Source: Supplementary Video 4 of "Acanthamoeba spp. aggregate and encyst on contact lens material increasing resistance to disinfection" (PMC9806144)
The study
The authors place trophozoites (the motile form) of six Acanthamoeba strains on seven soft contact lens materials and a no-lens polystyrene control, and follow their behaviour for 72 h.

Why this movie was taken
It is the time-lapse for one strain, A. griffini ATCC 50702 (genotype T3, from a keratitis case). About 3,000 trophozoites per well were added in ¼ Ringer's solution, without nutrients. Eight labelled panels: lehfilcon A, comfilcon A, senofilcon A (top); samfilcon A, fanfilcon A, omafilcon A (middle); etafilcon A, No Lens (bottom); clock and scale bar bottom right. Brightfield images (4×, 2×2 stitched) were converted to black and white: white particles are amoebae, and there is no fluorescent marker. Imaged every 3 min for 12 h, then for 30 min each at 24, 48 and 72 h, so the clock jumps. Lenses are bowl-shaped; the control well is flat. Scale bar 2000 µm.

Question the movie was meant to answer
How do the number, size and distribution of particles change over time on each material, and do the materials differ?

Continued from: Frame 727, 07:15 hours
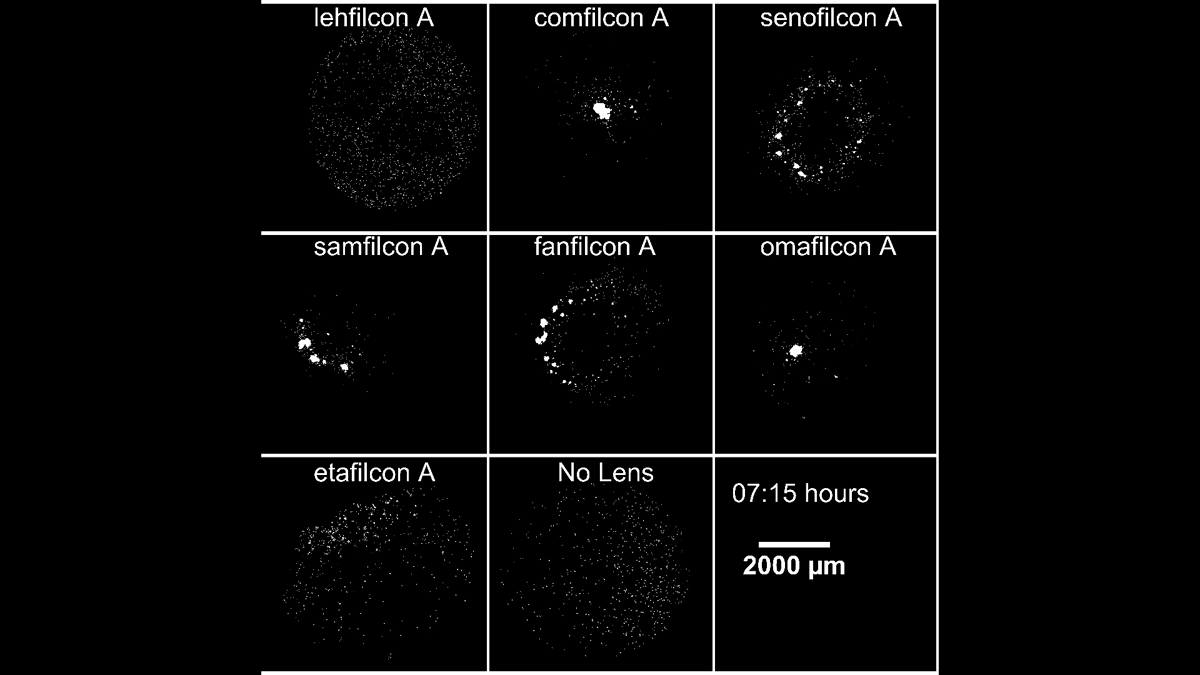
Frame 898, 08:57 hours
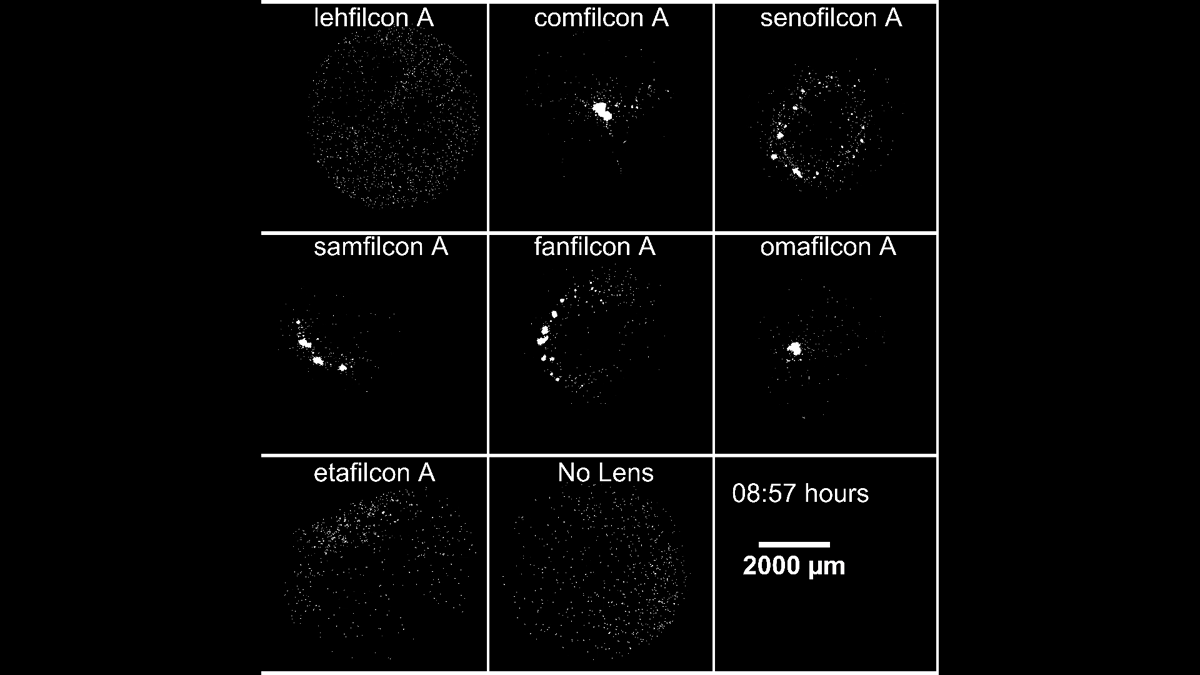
The aggregates are now in slow turnover: they hold together and keep reshaping, but gain little visible size. Omafilcon A's mass goes from rounded to lobed to slightly elongated and back to an irregular outline, so its earlier rounding was not a steady approach to a sphere. Comfilcon A's clump stretches into two joined lobes. Both suggest trophozoites still pulling on one another by actin-driven crawling, rather than a mass of fixed cysts.

On senofilcon A, two adjacent clumps join into one elongated body by about 08:39, while others stay separate. On fanfilcon A, the two largest draw almost into contact without clearly merging.

More singles surround comfilcon A's clump from about 08:24, including a loose arm to one side. Some cells may be leaving it, but arrivals or changing detection would look the same.

Etafilcon A's band remains mostly single cells. The one-sided crowding on No Lens continues to ease slowly as cells spread inward, still without clumping, and lehfilcon A is essentially unchanged.

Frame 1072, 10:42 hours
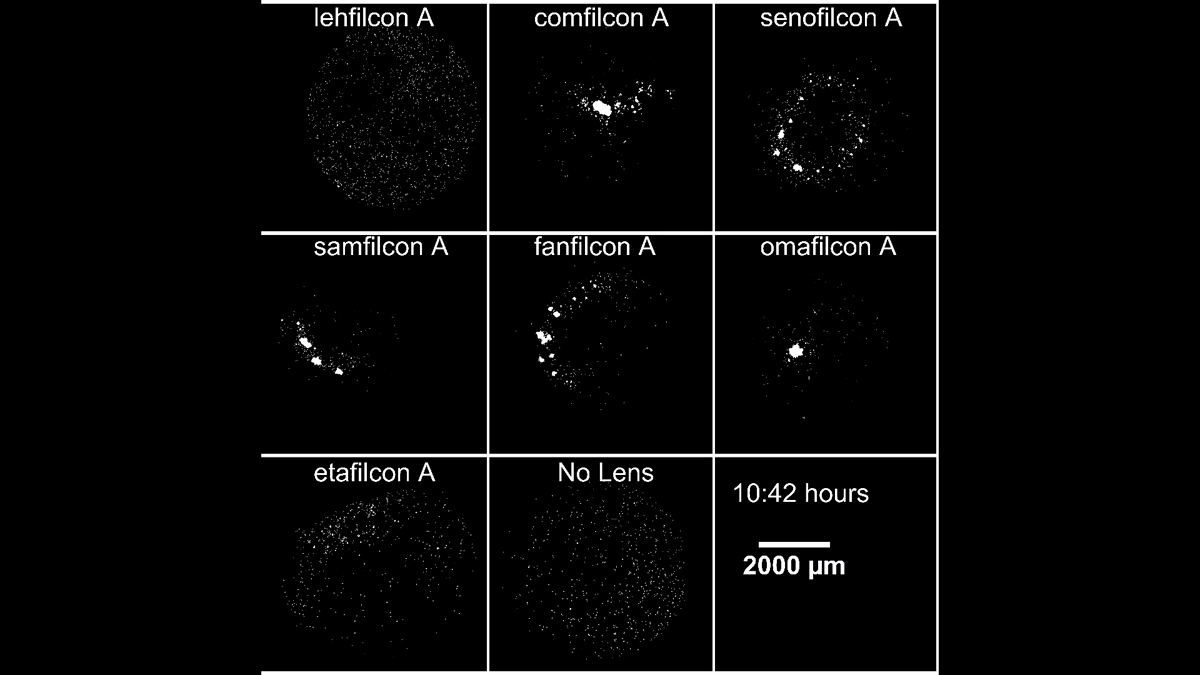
The larger aggregates are still cohesive and mobile, and fusion continues. On fanfilcon A, the two clumps that had nearly touched join by about 09:30-09:48 into one lobed body. Further round the ring, a smaller clump closes a gap of about 300 µm to its neighbour down to about 100 µm, stopping just short of merging. That is about 2 µm per minute. *Acanthamoeba* trophozoites are reported to crawl at about 12 µm per minute (PMC8398851), and this strain was among the slowest of eight genotypes tested (PMC12626805), so crawling is fast enough, though sliding is possible. The new body stays lobed, so cells probably adhere at once but rearrange slowly. Senofilcon A's elongated clump becomes more compact, as does omafilcon A's mass.

On comfilcon A, the main clump swings round to a flatter oval while the loose arm beside it gains small secondary clusters. The clump does not obviously shrink, so large-scale shedding is unlikely; newly arriving or newly detected cells fit better.

Etafilcon A's band keeps thinning, and the one-sided crowding on No Lens eases a little more, as random crawling would produce. Lehfilcon A stays dispersed.

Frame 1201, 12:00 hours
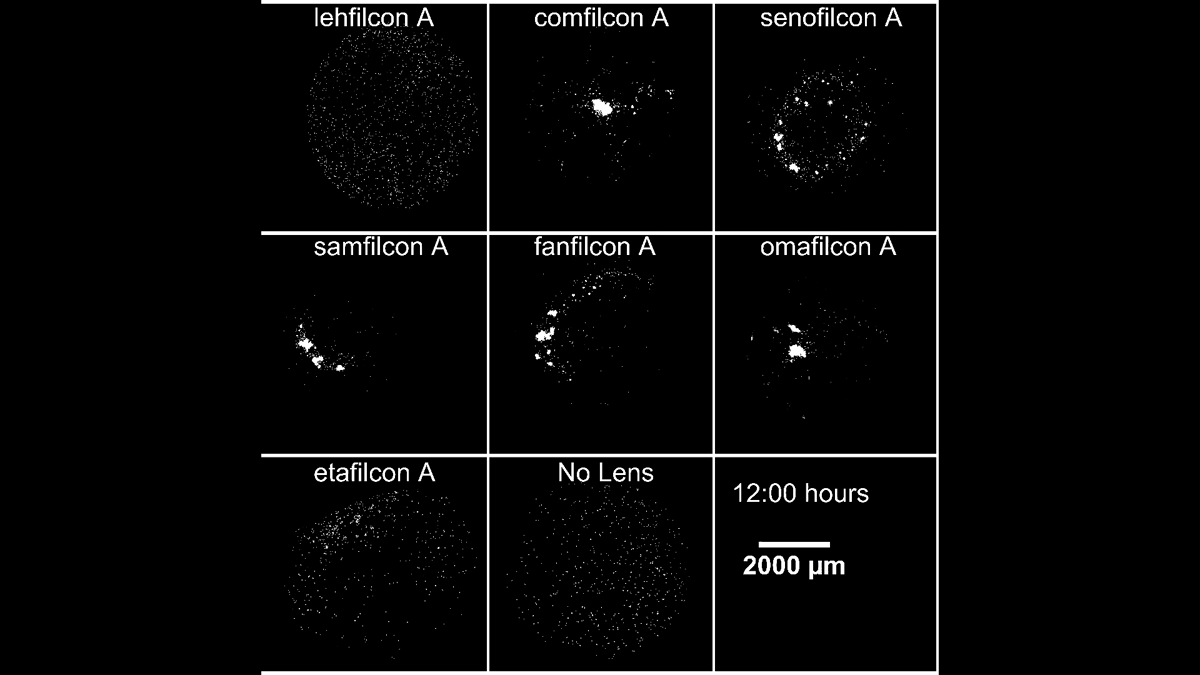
The amoebae can still start new aggregates after nearly 12 hours without food, so clumping is not confined to the early crowding. On omafilcon A, the sparse cells beside the main mass gather into a small cluster by about 11:33, which reaches roughly 300 µm long by 12:00. The main mass broadens rather than shrinks, so shedding of a large fragment is unlikely; roaming or newly detected cells probably supplied it.

On comfilcon A, the main clump's outline becomes roughly a fifth larger and more irregular while the loose arm persists, which favours recruitment over dispersal, although flattening would also enlarge it. Fanfilcon A's nearly touching pair completes its fusion by 10:54. Its central body does not round up but stretches from about 450 to 600 µm and extends an arm, so its cells are still rearranging. On senofilcon A, two clumps approach from about 500 to 300 µm apart without joining, and small clusters form elsewhere inside the ring.

Etafilcon A's band persists as mostly single cells, so its earlier thinning has stalled. Lehfilcon A and No Lens remain dispersed.

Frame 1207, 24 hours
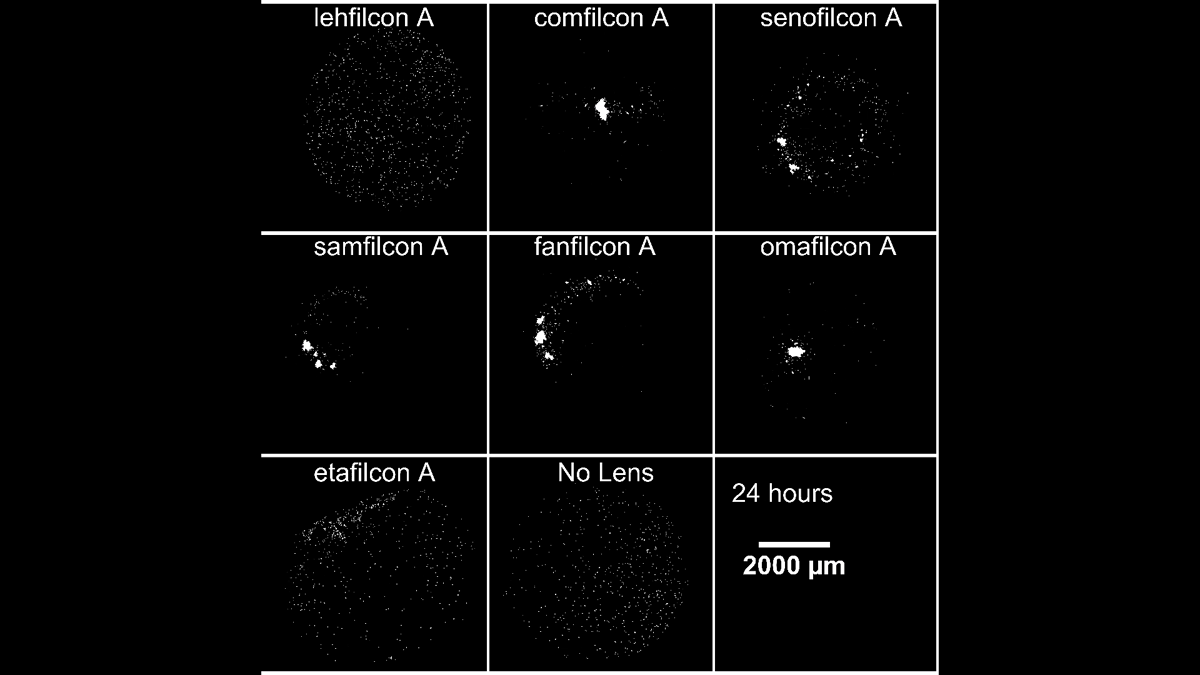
The established aggregates outlast a full day of starvation, and consolidation probably continued during the unseen 12 hours. On senofilcon A, the two clumps that had been approaching are now one compact body, most likely by fusion, while its neighbour about 800 µm away stays separate. Fanfilcon A's small lower clusters are likewise replaced by one larger clump, and samfilcon A keeps three main close bodies. On omafilcon A, the new cluster is gone and a single mass remains, with more singles close around it.

On all five clumping materials the clumps cover less area than at 12:00, by roughly 15–40%. Cells may have packed in depth, rounded up or left; fewer singles on most of these lenses do not suggest large-scale dispersal, unless lost cells went undetected. Comfilcon A's clump is also elongated across its earlier orientation.

Etafilcon A's band narrows against a straight edge without forming large clumps; lens shift could contribute. Lehfilcon A and No Lens stay dispersed, so time alone does not produce clumping. In flat wells of ¼ Ringer's, this strain belonged to a group with 20–50% encystment over 24–72 hours (PMC12626805), but cysts cannot be recognised here.

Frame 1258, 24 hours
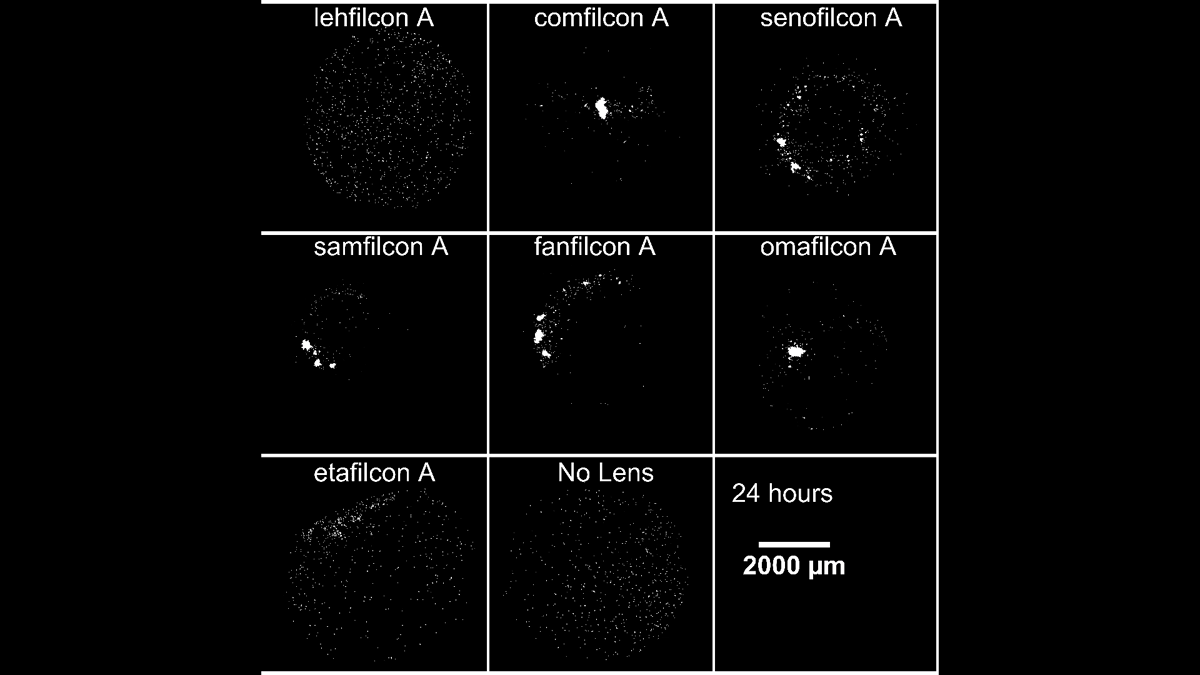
The aggregates are close to a steady state at 24 hours: they hold together with little net growth, and none fuse during this half hour. Comfilcon A's clump trims its outline slightly, and fanfilcon A's lower clump changes shape and edges about 100 µm toward its larger neighbour. At least some clumps are therefore probably still held by motile trophozoites rather than being inert masses of cysts. Samfilcon A's three bodies barely change, so nearness alone does not make clumps fuse quickly.

On omafilcon A, scattered singles gradually appear far from the mass while its near halo thins on one side. Some cells may be roaming outward, but their appearance around the distant rim fits improving detection better than shedding from the clump. No cells were added here, so this slightly strengthens the case that detection contributed to the early rise in counts.

Etafilcon A's band persists without large clumps, and lehfilcon A and No Lens stay dispersed.

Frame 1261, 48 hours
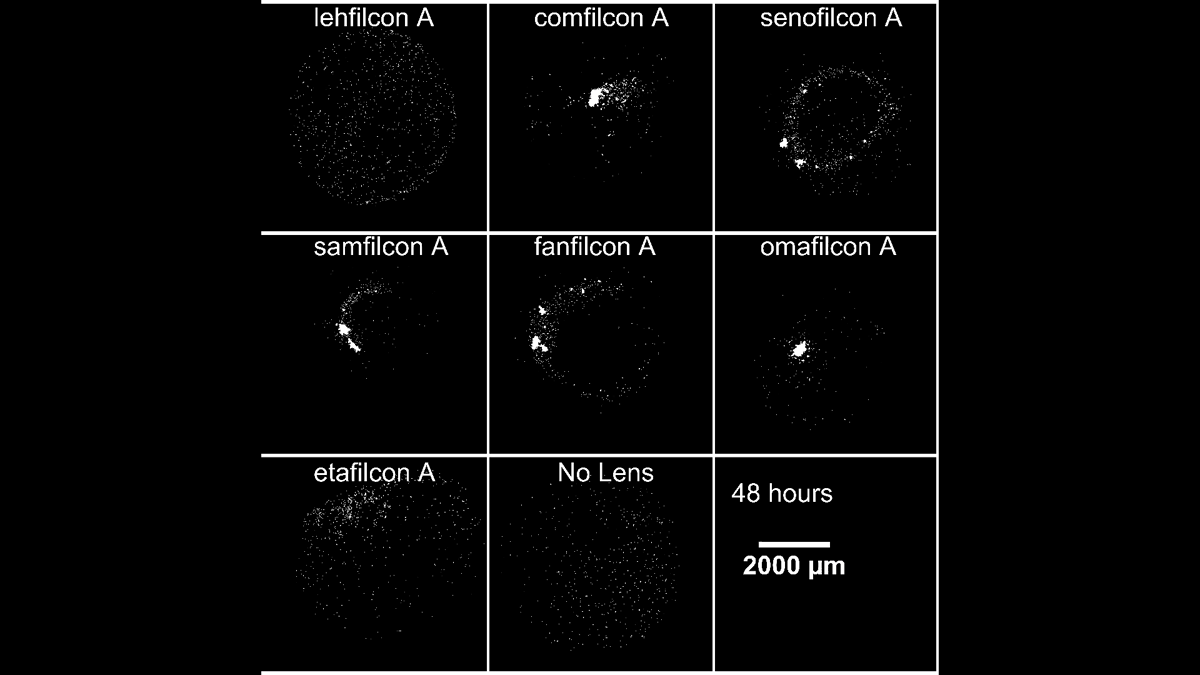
The surviving aggregates still consolidate locally during the unseen day, while many more single amoebae appear around them. On fanfilcon A, two bodies about 500 µm apart now form one lobed body, most likely by fusion. The third, initially just as close, now lies roughly 900 µm away, so if identities hold, nearness alone does not decide which clumps join. On samfilcon A, three bodies become two, the lower one elongated as if built from two smaller clumps. Senofilcon A's pair stays about 700–800 µm apart.

Singles thicken the rings of senofilcon A, samfilcon A and fanfilcon A, and form a cloud beside comfilcon A's clump. Some cells may be leaving aggregates as starvation weakens adhesion, but the main clumps do not obviously shrink. The lenses have also shifted, so changed focus could reveal cells.

Lehfilcon A and No Lens remain dispersed but lose about a fifth and a quarter of their detectable amoebae. This argues against a general rise by division; some of these cells may have detached, rounded up, encysted or dropped below detection. Etafilcon A's band broadens into looser singles.

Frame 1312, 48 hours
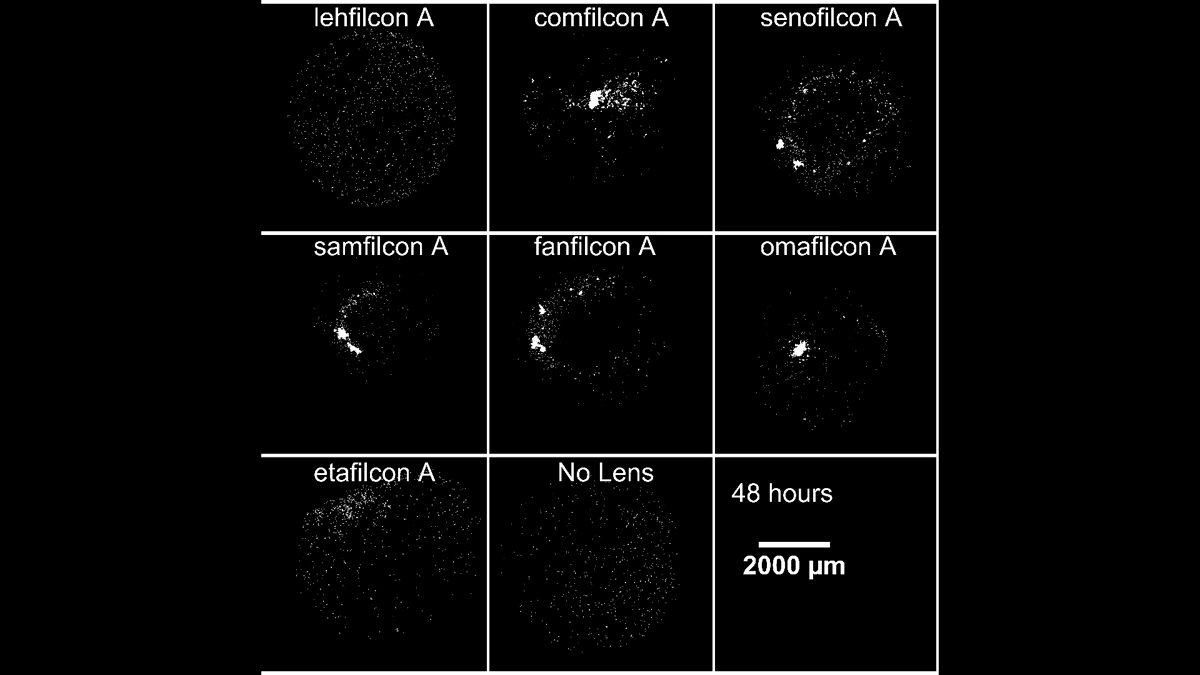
The main aggregates hold steady while the single amoebae around them redistribute. On senofilcon A the sharp ring of singles gradually loosens, with cells appearing both inside and outside it. The lower arc on fanfilcon A and the upper arc on samfilcon A blur in the same way. Trophozoites crawling at several micrometres per minute could spread this far in half an hour, so many singles are probably still motile and not encysted.

Yet singles also become more detectable around comfilcon A's clump and on omafilcon A's far rim, without obvious loss from either aggregate. Similar rises followed time zero and the 24-hour restart, so resettling, warming or focus drift after the plate returns to the microscope probably contributes. This makes starvation-driven shedding a weaker explanation.

Fanfilcon A's lobed body and samfilcon A's close pair change only slightly, and no clumps fuse. Etafilcon A keeps its loose band; lehfilcon A and No Lens stay dispersed.

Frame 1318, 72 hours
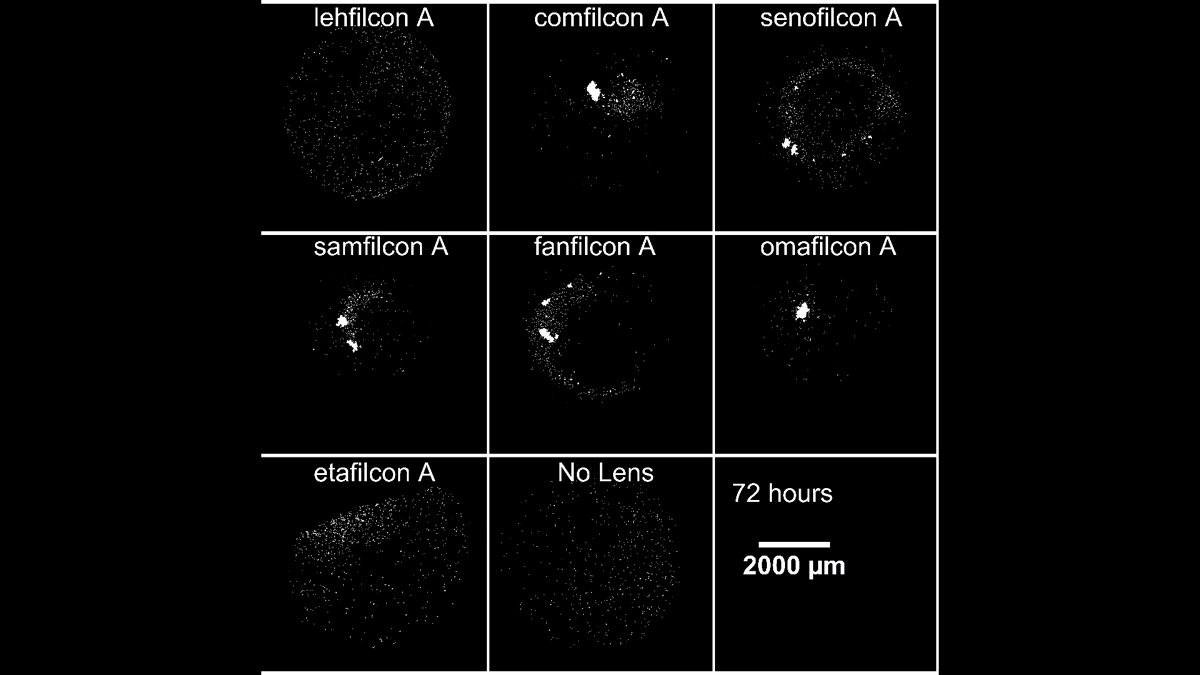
The aggregates survive a third day without food and still change position relative to each other, so cell-cell adhesion is durable. On senofilcon A the two clumps close from about 700–800 to 300 µm apart without fusing, showing again that wide gaps need not persist. Crawling or sliding could do this over the unseen 24 hours. Samfilcon A's pair instead moves apart, from about 540 to 720 µm between centres, which again shows that nearness does not ensure fusion. Fanfilcon A's lobed body becomes one elongated mass. Omafilcon A's compact mass lies about 1 mm away, but its surrounding singles shift similarly, so the lens probably moved.

Single amoebae appear finer on comfilcon A, senofilcon A and fanfilcon A. Some may have rounded up or encysted, since cysts are smaller than spread trophozoites, but sharper focus would look the same. Comfilcon A's clump now stands clear of its cloud of singles and is no smaller, arguing against major shedding.

Etafilcon A's band grows denser against its straight edge without large clumps; lehfilcon A and No Lens stay dispersed.

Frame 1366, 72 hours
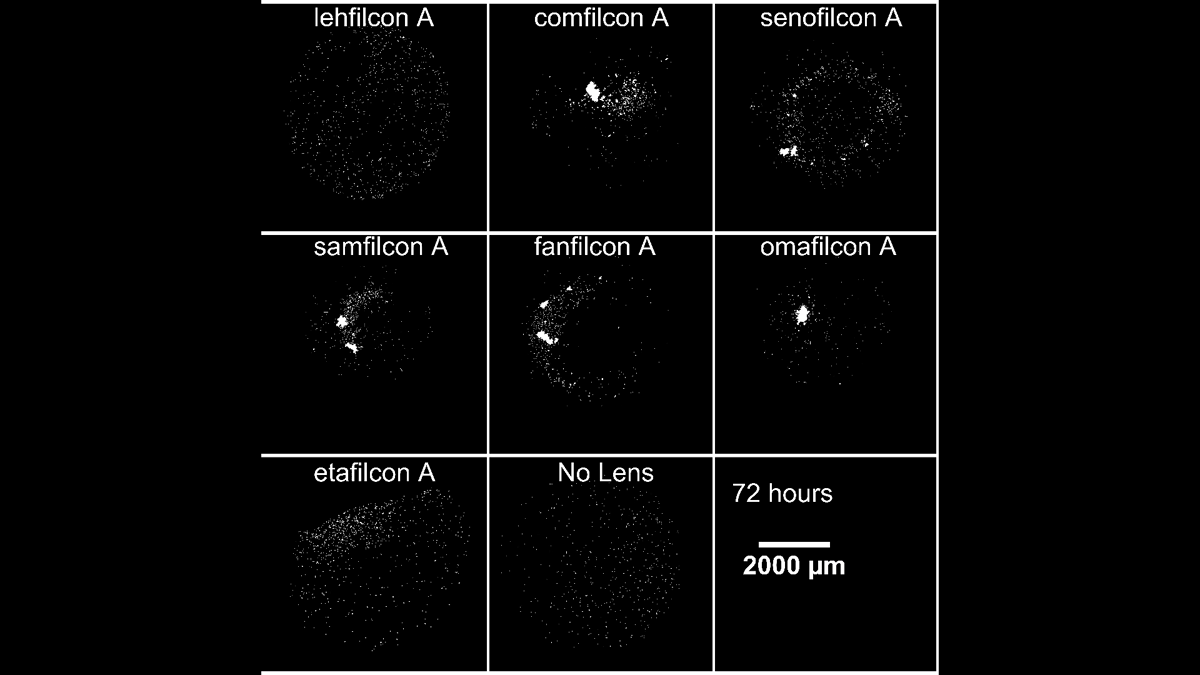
The amoebae end the experiment in the same two states, with durable clumps on five materials and single cells that probably still move. The sharp arcs of singles on senofilcon A, fanfilcon A and samfilcon A gradually loosen both inward and outward. One-way drift would not do this, whereas random crawling would, though changing focus could contribute. With singles beside comfilcon A's clump looking coarser again, this weakens my suggestion that finer particles marked encystment; some cysts remain possible.

On senofilcon A the close pair swings level without fusing. Small clusters elsewhere on that lens descend by a similar 200 µm, mostly early, so lens settling probably moved them, and such shifts may also explain part of the approach I credited to crawling.

No large clump clearly dissolves. Lehfilcon A and No Lens never clump, and etafilcon A keeps its loose band. Material differences are thus persistent here, but chemistry, lens shape and local crowding remain inseparable, and particle counts underestimate clumped cells.

